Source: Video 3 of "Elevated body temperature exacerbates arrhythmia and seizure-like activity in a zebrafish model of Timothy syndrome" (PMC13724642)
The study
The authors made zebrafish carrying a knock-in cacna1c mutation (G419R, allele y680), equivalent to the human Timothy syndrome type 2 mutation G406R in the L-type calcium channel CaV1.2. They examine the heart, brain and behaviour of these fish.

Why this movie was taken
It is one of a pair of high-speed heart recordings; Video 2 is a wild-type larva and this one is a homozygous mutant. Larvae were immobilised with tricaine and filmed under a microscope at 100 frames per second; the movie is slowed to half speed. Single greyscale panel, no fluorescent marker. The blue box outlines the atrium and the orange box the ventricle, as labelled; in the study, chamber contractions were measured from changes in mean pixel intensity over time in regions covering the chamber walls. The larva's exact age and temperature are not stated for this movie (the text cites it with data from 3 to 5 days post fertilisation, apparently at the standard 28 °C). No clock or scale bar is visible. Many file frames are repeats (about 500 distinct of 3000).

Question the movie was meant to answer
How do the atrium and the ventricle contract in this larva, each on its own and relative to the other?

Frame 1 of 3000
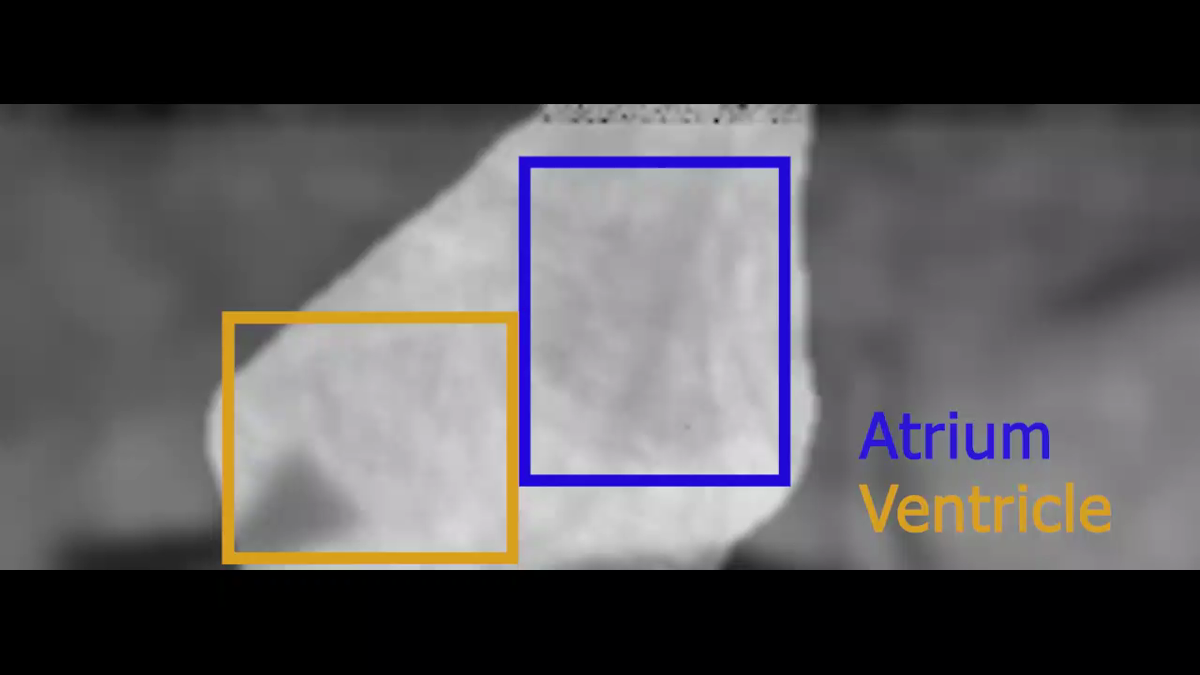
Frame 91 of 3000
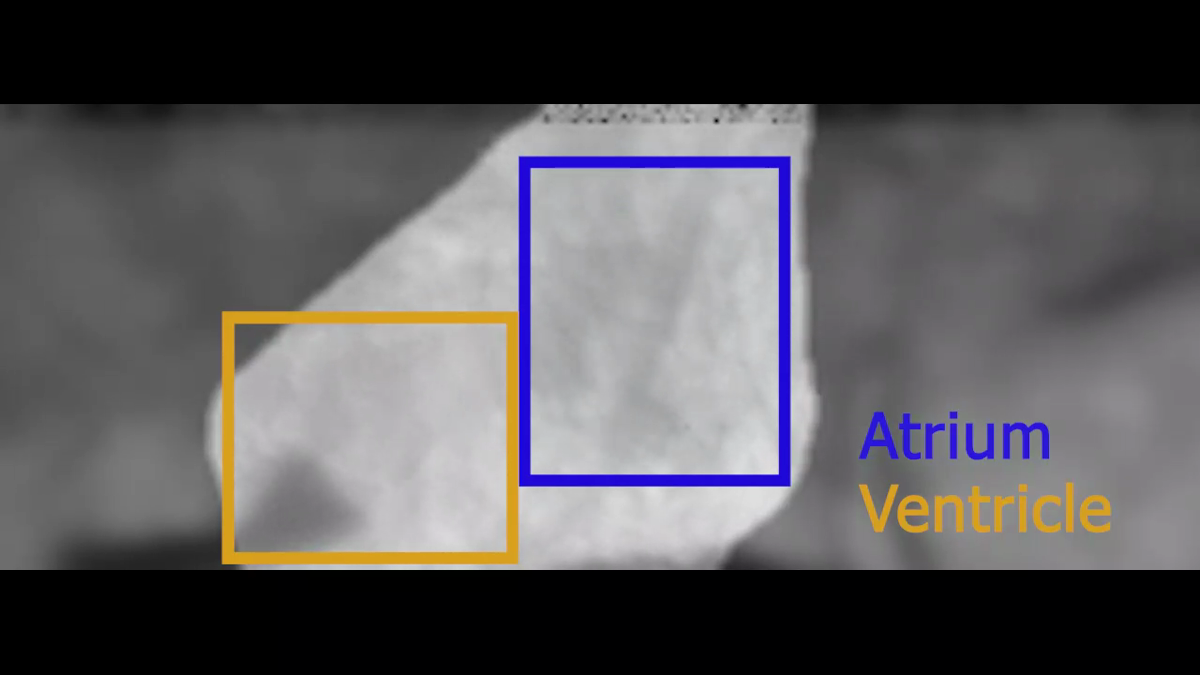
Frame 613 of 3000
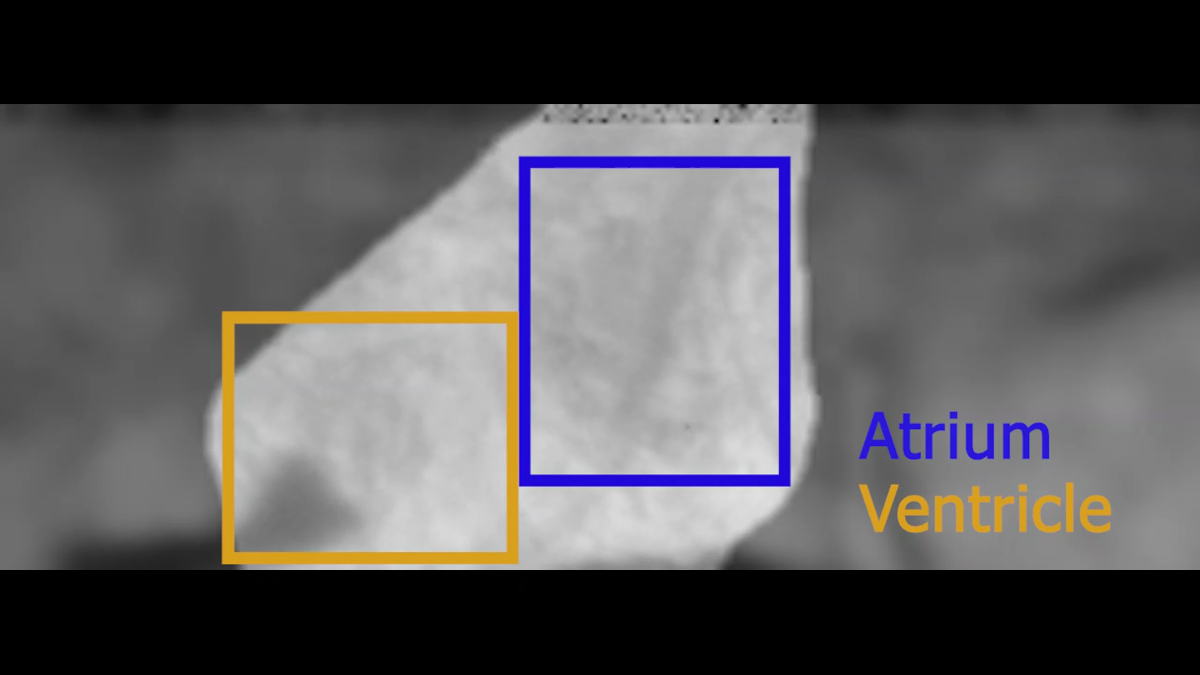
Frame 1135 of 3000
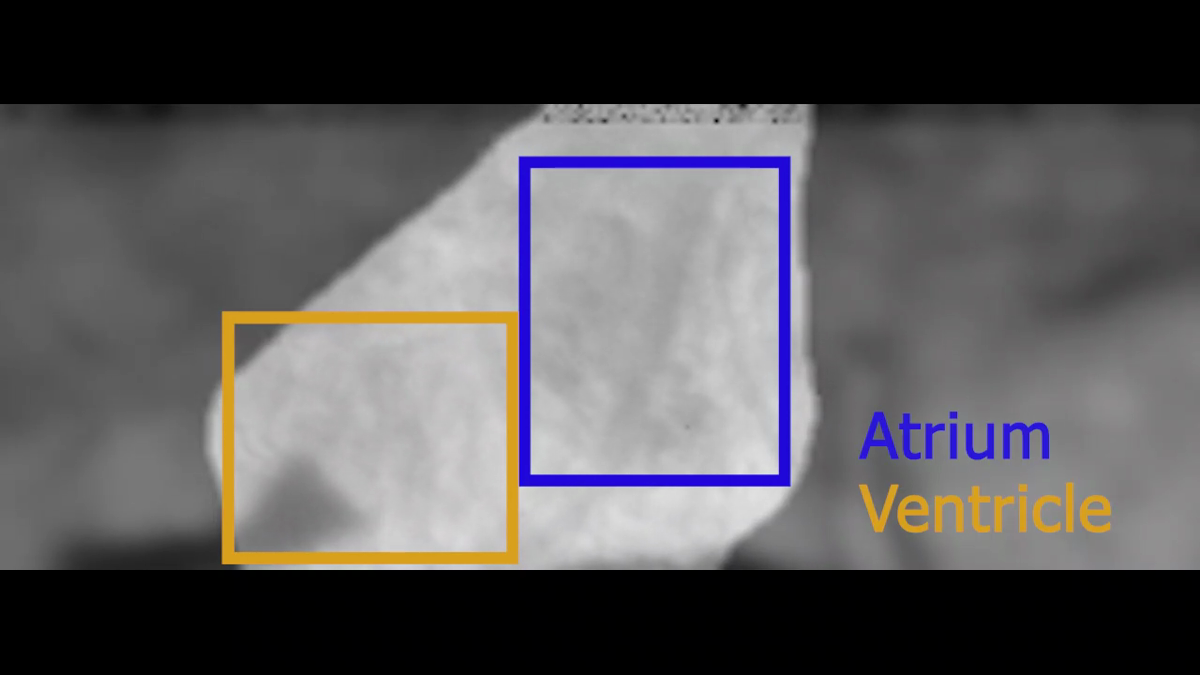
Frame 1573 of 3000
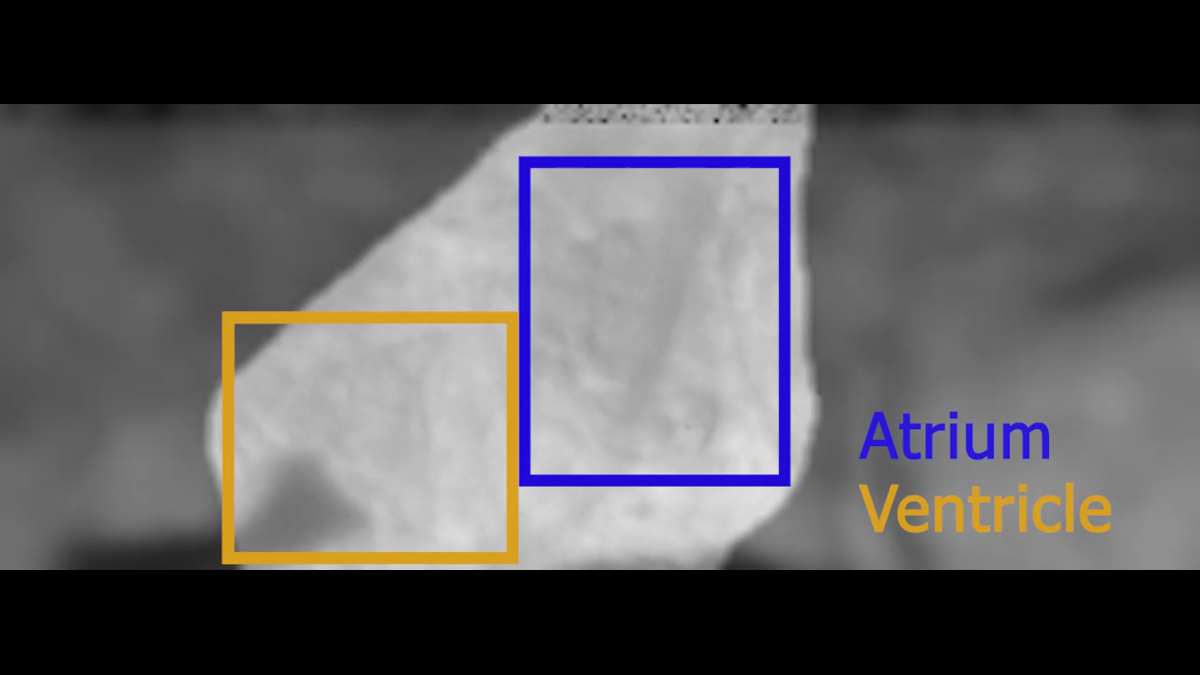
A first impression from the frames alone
The two atrial intervals are unequal in every cycle, and the short one contains the ventricular beat. Seen: the notes time the second atrial contraction about 35 frames after the first and the next strong one about 53 frames later, in all 34 cycles; the kymograph shows the same uneven doublet from start to end. Simple 2:1 block under an evenly firing pacemaker should put the unanswered contraction midway. Known: in human heart block, atrial intervals that enclose a ventricular beat can be shorter (ventriculophasic arrhythmia), but the effect is usually modest, whereas here the long interval is about 1.5 times the short one. Inference: the ventricular beat may advance the next pacemaker discharge, for example through stretch as the atrium refills, or the interval without a ventricular beat may be delayed. The short interval matches the wild-type beat interval given in the summary, which leans toward a delayed long interval. A coupled early atrial beat that is blocked would look the same. The cause is unexplained by the background and would matter, because it asks whether mutant CaV1.2 also disturbs the pacemaker or atrium.

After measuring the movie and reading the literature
Atrial beats pair unevenly in one mutant heart
In one filmed Timothy syndrome zebrafish larva the atrium beats in uneven pairs, the second gap about 1.5 times the first in every one of 33 complete cycles, and the second beat of each pair gets no ventricular beat, so this is not an even atrial rhythm with every second beat failing to get through; the cause is untested.

In the single mutant heart movie, the atrium contracts twice per ventricular cycle at unequal intervals. In 33 of 33 complete cycles the unanswered contraction follows the conducted one early: 34.6 +/- 0.7 frames, then 53.3 +/- 0.6 to the next, with ranges that do not overlap. Four of four atrial quadrants show it and no kept frames are duplicates. The one wild-type movie shows 84 even intervals of 34.9 +/- 0.8 frames. The observation is real in this larva; whether it holds for mutants in general is unknown.

The ventricle fills with the first atrial beat and empties between about +10 and +30 frames, so its mechanical beat lies inside the short interval; the unanswered atrial beat starts as emptying ends. That part of the first reader's note also stands.

The cause is untested, and the available tests do not settle it. The direction-of-spread test was mixed: the conducted beat runs right to left, but in the unanswered beat the left and right edges brighten together and the middle follows. This may mean a different origin, or movement of the neighbouring ventricle. I withdraw the view that both beats spread alike. Measurements that suit ventricular control of the pacemaker are the position of the ventricular beat and the equality of the short and wild-type intervals. Against it, one other mutant goes from 1:1 to 2:1 while its atrial line stays near 170 bpm with only a faint half-rate line; in this movie the half-rate line is the stronger one.

I lean, at 38%, to an early coupled atrial beat that is blocked. The long interval drifts slightly while the short one does not (p=0.03 and 0.60), which is weak support. The same pattern was diagnosed as blocked atrial bigeminy in a human infant first suspected of AV block. Ventriculophasic timing (27%), sinoatrial exit block (12%) and an echo beat (10%) remain open. Exit block is not ruled out by rate: the sinus rate it needs, about 205 bpm at 10 ms per frame, lies among the 28 C rates in Supplementary Fig. 10C.

The paper reports rates and A:V ratios and describes something similar to 2:1 AV block; uneven atrial timing is not mentioned in the text I read. Main Fig. 3 shows this experiment and could not be opened, so it may be plotted there. What is left is modest: in one larva, A:V ratio hides a timing difference that matters for naming the arrhythmia. Re-timing atrial intervals in the authors' existing recordings of 2:1 mutants would show how common it is.

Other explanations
1) Ventriculophasic timing (ventricular systole shortens, or its absence lengthens, the next atrial interval), about 27%. For: mechanical systole lies in the short interval; short interval 34.6 equals wild-type 34.9 frames (one fish each). Against: Supplementary Fig. 4E larva (1 fish); a 1.54 ratio is large by general clinical knowledge; acute atrial dilation did not change heart rate in 48 h larvae (PMC10060984), though at 21 C, another stage and sustained stretch.
2) 3:2 Wenckebach-type sinoatrial exit block, about 12%. For: long is less than twice short; the needed sinus cycle (about 29 frames) is faster than the wild-type clip but, at 10 ms per frame, about 205 bpm, within the 28 C rates of Supplementary Fig. 10C. Against: no third event in the long interval, though a node firing alone would be invisible.
3) Retrograde or AV-nodal echo beat, about 10%. For: early left edge in the unanswered beat. Against: right edge is equally early and top still leads bottom. Not excluded.
4) Ventricular motion leaking into the atrial box or frame artefact as the source of the doublet, about 3%. Against: 4 of 4 quadrants agree, tissue to the right of the atrium moves with both beats, no duplicate frames.
5) Other, including tricaine, about 10%.

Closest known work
Nearest: PMC11322077 (opened, passages): infant with blocked atrial bigeminy first taken for AV block; same short-then-long P-P pattern and fixed R-R; differs in human, ECG, no calcium-channel mutation. What is left as new: the same timing seen mechanically in one CaV1.2 gain-of-function zebrafish larva shown as an example of 2:1 AV block. Others: PMC2811208 (opened): long QT with 2:1 block; atrial unevenness not mentioned in passages read. PMC10969970 (opened, passages): popdc1 zebrafish with 2:1 AV block; atrial alternation not mentioned in passages read. PMC11390567 (opened, passages): definition of Mobitz type II block requires constant sinus rate and exclusion of concealed extrasystoles; it excludes 2:1 block from that type. PMC12905712 (opened): sinoatrial Wenckebach as a cause of grouped atrial beats. PMC10060984 (opened, passages): no rate response to atrial dilation at 48 h. PMC12190319 (opened, passages): preprint of the source. PMC5815663 (abstract only): blocked atrial bigeminy.

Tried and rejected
Withdrawn: my earlier statement that both atrial beats spread the same way. The pixel maps correlate (r=0.56) but the plane fit had almost no right-left slope for the unanswered beat (-0.007 against -0.090), and the strip test with bootstrap shows its left edge as early as its right. Rejected: duplicate frames; rise-time bias; visible third atrial event; alternating strength alone as source of the half-rate line. Undecided: interval correlations (-0.29, 0.15), limited by sampling error. Wild-type ventricular peak intervals were noisy (SD 3.1 frames), so the control rests on the atrial trace. Literature searches gave no direct match in zebrafish; abstracts only, so weak evidence of absence.

